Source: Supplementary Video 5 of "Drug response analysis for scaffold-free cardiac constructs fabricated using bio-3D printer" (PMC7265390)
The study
The authors print spheroids of human iPSC-derived cardiomyocytes (iCell2, 50%), endothelial cells (HUVECs, 25%) and dermal fibroblasts (NHDF, 25%) onto a needle array, where they form a scaffold-free tubular construct three layers high. They track the movement of the needle tips as an indicator of contractile force, and test drugs on the constructs.

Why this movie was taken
It is the blebbistatin part of the drug tests. Blebbistatin inhibits heart muscle myosin and non-muscle myosin II ATPase. A construct cultured on the needles for 7 days is filmed through a stereomicroscope with the needle tips in view. No fluorescent marker is described, and the meaning of the blue-green colour is not stated. Text in the frames names the stage, from before addition to 60 min after removal. The drug (500 nM) was left on for 30 min, then replaced with fresh medium. The camera ran at 30 frames per s; playback speed and scale are not given.

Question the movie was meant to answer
Do the beating rate and the needle tip movement differ before, during and after blebbistatin treatment, and if so, how?

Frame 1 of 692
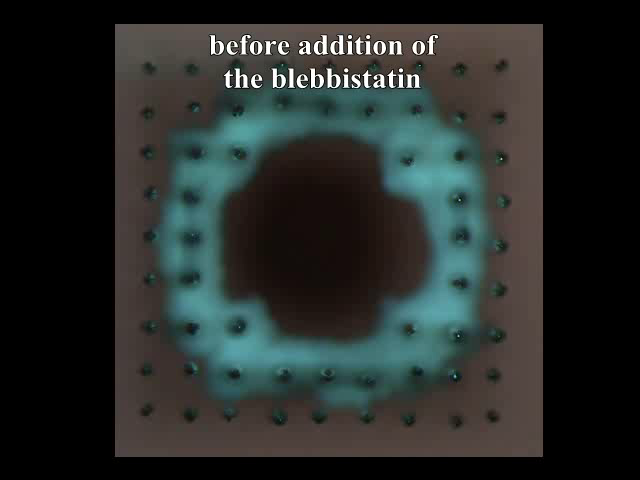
The system is a small ring of engineered heart tissue, the end-on view of a three-layer tube of fused spheroids. Its cardiomyocytes generate the beat: in such cells, spontaneous action potentials raise calcium, calcium frees actin for myosin, and gap junctions can spread excitation so that neighbours shorten together. Fibroblasts probably supply matrix and a steadier tension through non-muscle myosin II, while the endothelial cells probably aid cohesion more than contraction. Because the tissue grips the needles, each contraction should bend them, and their tips report force.

Blebbistatin slows phosphate release from myosin, holding heads in a weakly bound state. It acts downstream of excitation, so tip movement could shrink while the electrical rhythm persists; a changed rate would need another explanation. At 500 nM, inhibition may be only partial.

Here the construct is untreated. After seven days the spheroids have merged into a continuous wall around an open lumen, with no clear borders between them, although the stepped inner edge still follows the needle layout. The tissue is blurred because focus is on the tips above it, so individual cells cannot be judged. A single frame cannot show whether the muscle is contracted or relaxed; this is the positional baseline.

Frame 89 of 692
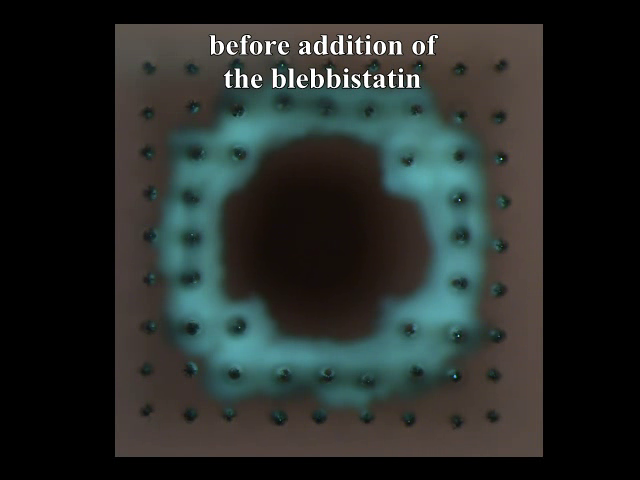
The untreated construct is beating. Its cardiomyocytes shorten together three times in this interval, and each twitch bends the needles by about 2% of the needle spacing at most before they spring back to the same resting places. Excitation probably spreads through coupled myocytes, because tips all around the ring move within about a fifteenth of a second of each other, while free needles outside the tissue stay still.

The movement shows how the wall pulls. Tips at the outer bends of the ring swing inward toward the lumen. The tip beside one inner corner swings the opposite way, into the wall, so the tissue between them is drawing together. Needles midway along the straight sides hardly move, probably because muscle pulls them from both sides.

The twitches come about every 29 frames. In the same study, a construct paced at 1 Hz beats every 30 frames, so playback is real time and the rate here is near 63 per min. Each twitch is over half its peak for only about a quarter of a second, and the resting shape between beats does not drift.

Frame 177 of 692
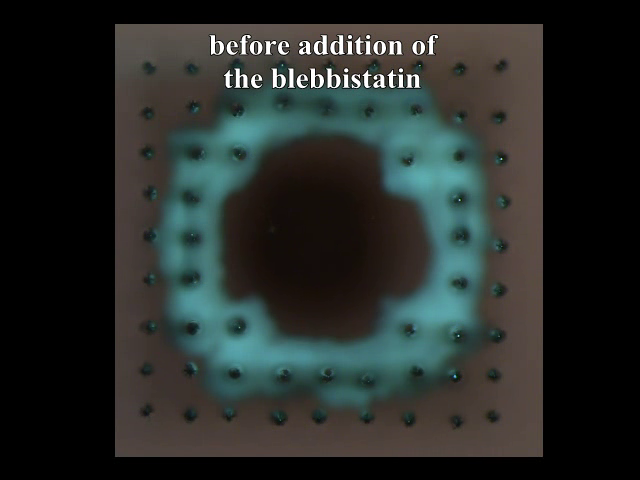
The untreated construct keeps a regular beat: three more whole-ring twitches follow at nearly even spacing of 28 to 29 frames, close to one per second, and a further one is just starting as the interval ends. Each is about as strong as those before, so the pacemaking cells are firing steadily and every excitation calls up a similar amount of cardiac myosin force. This is a usable pre-drug baseline for both rate and amplitude.

Each twitch rises within about four to six frames, falls below half soon after, and then relaxes along a slower tail, as expected if calcium is cleared and myosin lets go of actin while the bent needles and tissue recoil. The embedded tips return to the same resting places, so standing tension is stable between beats.

The needles outside the tissue carry no muscle load and stay still through every beat. They serve as a built-in reference, and show that the embedded tips are moved by the tissue rather than by a shift of the whole field.

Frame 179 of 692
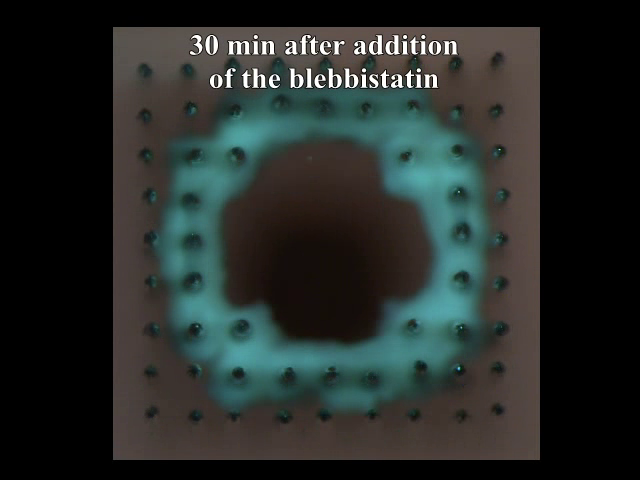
The construct has now had 30 minutes in blebbistatin, skipped in the cut between these frames, and its resting architecture has survived: the wall is continuous, the stepped lumen keeps nearly the same outline and span, and the tissue still grips its needles. Blebbistatin has therefore not caused gross slackening or detachment. Cell-cell adhesion, matrix and the needles probably hold this shape with little need for ongoing myosin cycling, and 500 nM may leave much non-muscle myosin II active, since reported half-inhibition values for these myosins are often around or above this dose.

The tips have shifted slightly, but the free needles shift with the embedded ones, so a changed viewing angle explains this better than lost muscle tension. Each stage therefore needs its own resting reference. Whether cardiac myosin now produces weaker twitches, or the rate has changed, cannot be judged from this single treated moment.

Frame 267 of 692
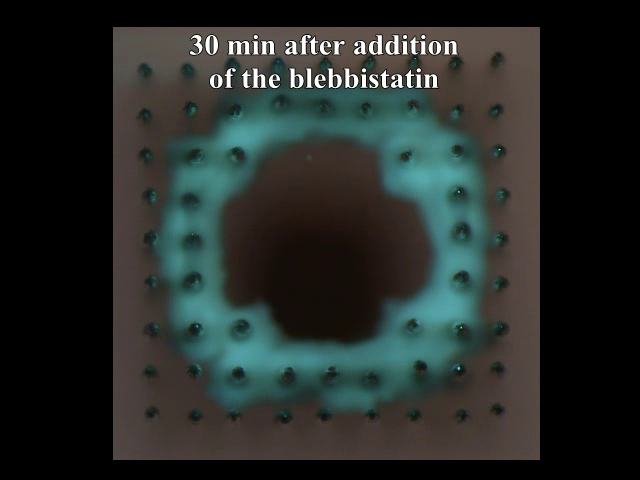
The construct goes on beating in blebbistatin, but more weakly: three whole-ring twitches occur here, and the embedded tips travel only about half as far as before the drug, while the free needles stay still. The same bends of the wall pull in much the same directions, so contraction has become smaller rather than rearranged. Blebbistatin holds myosin in a state with ADP and phosphate bound and favours the folded-back OFF state of the thick filament (PMC5746517), so fewer heads probably pull in each beat. A loss of about half is plausible at 500 nM, since cardiac myosin ATPase was half-inhibited at about 1.1 µM in one assay (PMC9995120); calcium was not imaged here.

The rhythm has changed far less. Twitches come about every 31 frames, near 58 per min against 63 before, and each lasts about as long at half height. Excitation therefore continues while its mechanical result shrinks, as expected for a drug acting downstream of the action potential.

The resting shape does not drift between beats, so adhesion, matrix and remaining myosin activity still carry the standing load.

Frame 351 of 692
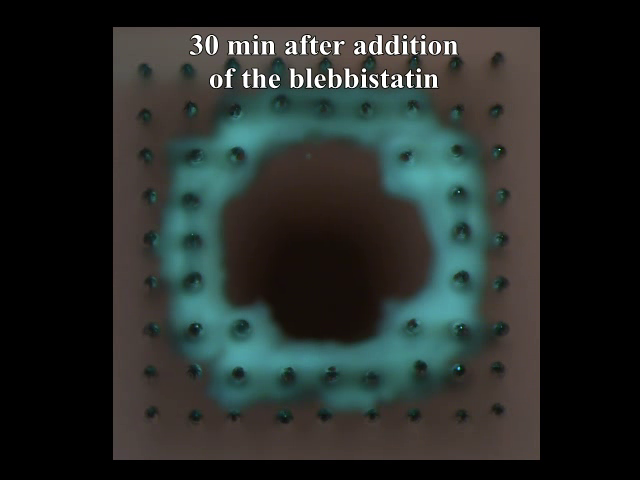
The blebbistatin-treated construct keeps its weakened but regular beat. Three more twitches pass through the whole ring, each bending the embedded needles about half as far as before the drug and no less than the treated beats just before. Force is therefore neither recovering nor falling further over these few seconds, although slower change over minutes cannot be judged from so short a clip.

Across the treated stage the beats average about 59 per min, against 63 before. This small slowing need not come from myosin: beating in these constructs depends strongly on temperature in the same study, so slight cooling at the medium change could explain it, as could feedback from reduced mechanical tension. In mouse cardiomyocyte cultures, a much higher dose stopped contraction without changing the mean beat rate (PMC9541716).

The lumen edge and stepped corners return to the same place after each beat. The useful comparison will be after washout: because blebbistatin binds reversibly, twitch force should tend to recover, although drug retained in the tissue could delay this.

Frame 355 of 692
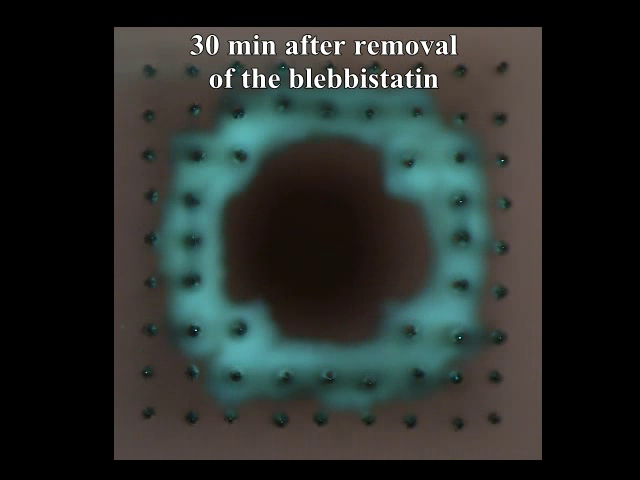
The construct has now spent 30 minutes in fresh medium, skipped in the cut, and its resting form is essentially the same as under blebbistatin: the wall is continuous, the stepped lumen keeps its outline, and the tissue still grips its needles. As blebbistatin leaves myosin, more heads should be free to enter force-producing states, yet the lumen has not visibly tightened. This fits the idea that adhesion, matrix and the needles set the standing shape. It could also mean that 500 nM removed little resting tension, or that drug is still held in the tissue.

The tips on one side have shifted along the wall, but the free needles beside them moved almost equally while the tissue outline stayed put. That points to a changed viewing tilt, probably from handling at the medium change, rather than renewed muscle pull. Recovery of twitch force or rate cannot be read from this single washout moment.

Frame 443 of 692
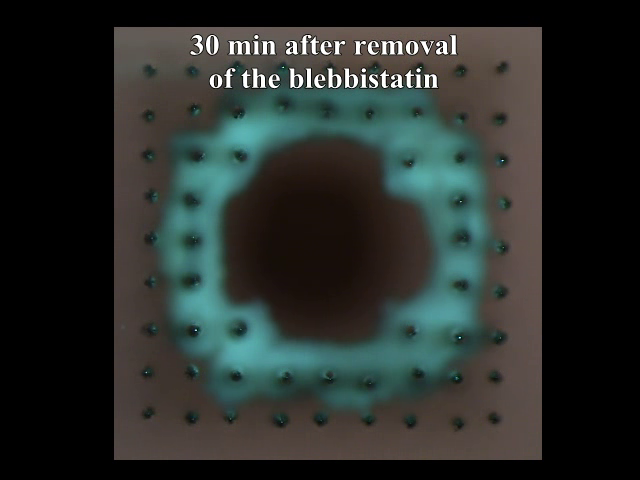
The washed construct beats more strongly than it did in blebbistatin. Three whole-ring twitches occur here, and the embedded tips now travel about 70% as far as before the drug, up from about half during treatment, while the free needles stay still. Cardiac myosin has probably regained part of its force as drug leaves its binding site; the rest may be lost to blebbistatin still held in the tissue, since it clings to surfaces and washes out poorly in other preparations (PMC4886532).

The rhythm has not followed the force. The twitches come about every 30 to 31 frames, near 59 per min, about as slow as under the drug even though each beat is stronger. Force and rate therefore seem to be set separately, which fits an inhibitor acting on myosin while pacemaking is influenced by something else, such as temperature or handling.

The twitches are nearly equal in size, so recovery shows as a difference between stages rather than a climb within these few seconds. Between beats the lumen edge and tips return to rest, with no progressive re-tightening.

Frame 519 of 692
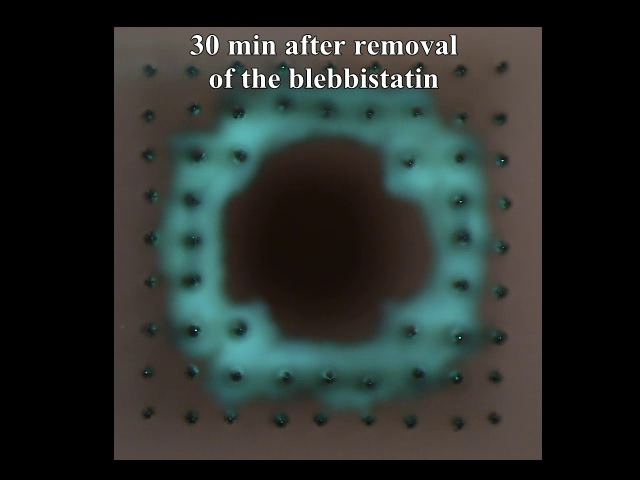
The washed construct beats twice more in this stretch, about 31 to 32 frames apart, with embedded tips still reaching about 70% of their pre-drug travel. The partial recovery at 30 minutes is therefore consistent from beat to beat, and the rate stays slightly slow, near 58 per min across the stage.

The ring's geometry decides where the beat can be read. Needles midway along a straight wall hardly move, probably because the cardiomyocytes around them pull from both sides and much of that force cancels. Needles at the bends, where two stretches of wall meet, feel a less balanced pull: outer-bend tips swing toward the lumen, while the tip beside one inner corner swings away from it, into the wall. This pattern is the same as before the drug, so washout is changing how hard the muscle pulls rather than which parts of the ring pull.

Between twitches the lumen edge, stepped corners and tips return to their resting places. Standing tension is neither building nor relaxing visibly within this stretch.

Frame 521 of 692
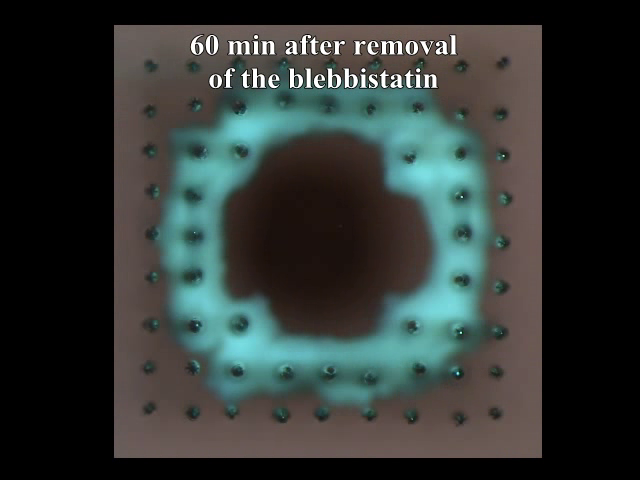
The construct has now had 60 minutes in fresh medium, half of it skipped in the cut, and it keeps its continuous wall, stepped lumen and grip on the needles. The lumen has nearly the same span as at 30 minutes, so the extra washout has brought no visible gain in resting tightness. Either 500 nM took away little standing tension, or the stiff needles prevent regained non-muscle myosin activity from reshaping the wall; these images cannot separate the two. The tissue shows no gross damage from drug exposure and medium changes.

Embedded and free tips have shifted together, with the tissue moving roughly along, which points to repositioning rather than muscle pull. The brighter wall comes with a lighter background, so illumination or exposure explains it better than a tissue response. More blebbistatin has probably left the cardiac myosin by now, but one moment cannot show whether twitch force or rate has recovered.

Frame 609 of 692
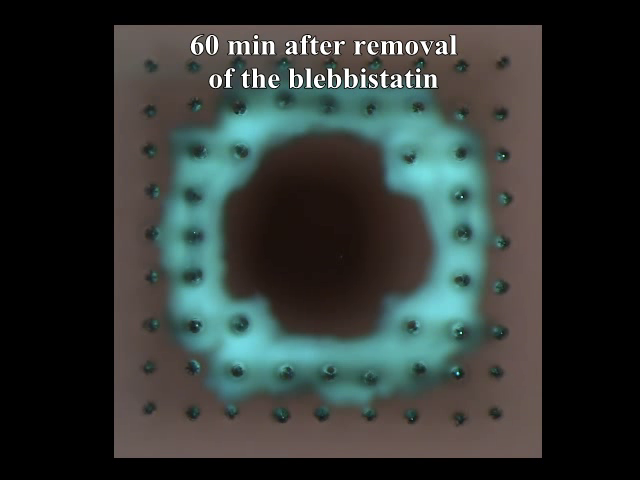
The construct at 60 minutes of washout is beating strongly again. Three full whole-ring twitches occur in this interval, and the embedded tips reach about 80 to 85% of their pre-drug travel, up from about 70% at 30 minutes and about half under the drug. Most of the lost twitch force has therefore returned, as expected if blebbistatin keeps leaving cardiac myosin; the remaining shortfall could be retained drug or slight rundown of the tissue. The beats come very evenly, every 28 frames or about 64 per min, so the rate is back to its pre-drug value. Free needles stay still and the embedded tips return to rest after each beat.

A suspended particle in the lumen drifts steadily one way, with no back-and-forth in time with the twitches. Slow convection or settling probably carries it. The wall is pulling on its needles without visibly pumping the medium, which fits shortening so small, around an open lumen, that little fluid is displaced.

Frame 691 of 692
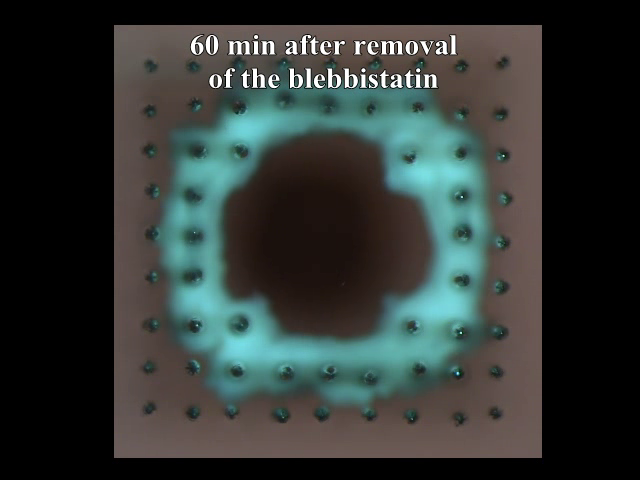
The construct ends the movie, 60 minutes into washout, still beating regularly. Three more twitches run through the ring about every 28 frames, near 64 per min, at about 80% of the pre-drug travel, and the last is still relaxing as the movie ends. The particle in the lumen keeps drifting the same way at a nearly even pace, so these small contractions do not visibly move the medium back and forth.

Across the stages, the muscle's twitch answered the drug while its rhythm and resting form barely did. Tip travel fell to about half in 500 nM blebbistatin, rose to about 70% after 30 minutes in fresh medium and to just over 80% after 60. The rate went from about 63 to 59, 58 and then 64 per min. Reversible loss of cardiac myosin force is the simplest cause, since stronger beats returned after washout, although no vehicle-only construct is shown here. The wall kept its shape throughout, which suggests that adhesion, matrix, remaining myosin activity and the stiff needles hold the resting form.

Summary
The construct is a ring of fused spheroids whose cardiomyocytes beat together. Each twitch bends the gripped needles by about 2% of the needle spacing at most, while free needles outside the tissue stay still. Tips at the outer bends swing toward the lumen, the tip beside one inner corner swings into the wall, and tips midway along straight sides hardly move.

Before drug (frames 1-177), six regular twitches are seen and a seventh begins. After 30 min in 500 nM blebbistatin (frames 179-353), six twitches continue at about half the tip travel. After 30 min of washout (355-519), five twitches reach about 70%, and after 60 min (521-691), six full twitches reach just over 80%. Playback is real time, because a construct paced at 1 Hz in the same study beats every 30 frames, so each clip lasts about six seconds. Between stages the resting tips shifted, but free needles shifted with them, which points to viewing angle or repositioning. The resting shape barely changed.

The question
Yes, needle tip movement differs clearly. Averaged over eight embedded tips and taking pre-drug travel as 100%, it is about 48% in blebbistatin (frames 179-353), 70% after 30 min of washout (355-519) and 82% after 60 min (521-691). The fall and partial recovery appear at every tip that moves well, and the beats within each clip are nearly equal.

The beating rate changes little: about 63 per min before, 59 in the drug, 58 after 30 min of washout and 64 after 60 min. It was still slow at 30 min of washout although force had begun to return, so rate does not simply follow the drug's effect on force. Slight cooling or handling could explain it, since beating in these constructs depends strongly on temperature in the same study. Twitch duration at half height stays near a quarter of a second throughout.

This fits a myosin inhibitor acting downstream of excitation: cardiac myosin ATPase is half-inhibited at about 1.1 µM (PMC9995120), and in mouse cardiomyocyte cultures a higher dose stopped contraction without changing mean rate (PMC9541716). The limits are one construct, five or six beats per stage, movement of a pixel or less, and no vehicle-only control.

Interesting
First, neighbouring tips at a bend are pulled toward each other: the outer one inward and, at one corner most clearly, the inner one outward. The motion is clear; that force cancels along the straight walls is a guess. Cutting one side of the ring and seeing whether mid-wall tips then move would test it.

Second, force recovers faster than rate: tip travel rises between drug and 30 min of washout while the rate stays slightly low, and the rate returns by 60 min. I am confident of the force, less so of a rate change of 6 to 8%. Longer recordings with calcium or voltage imaging at fixed temperature, with a vehicle-only construct, would separate pacemaking from handling.

Third, the resting lumen barely changes although twitch force halves, suggesting a largely passive set shape. My confidence is low to moderate, because stiff needles could hide lost tension. Removing constructs from the needles with and without blebbistatin, across doses, and measuring lumen shrinkage would separate these.

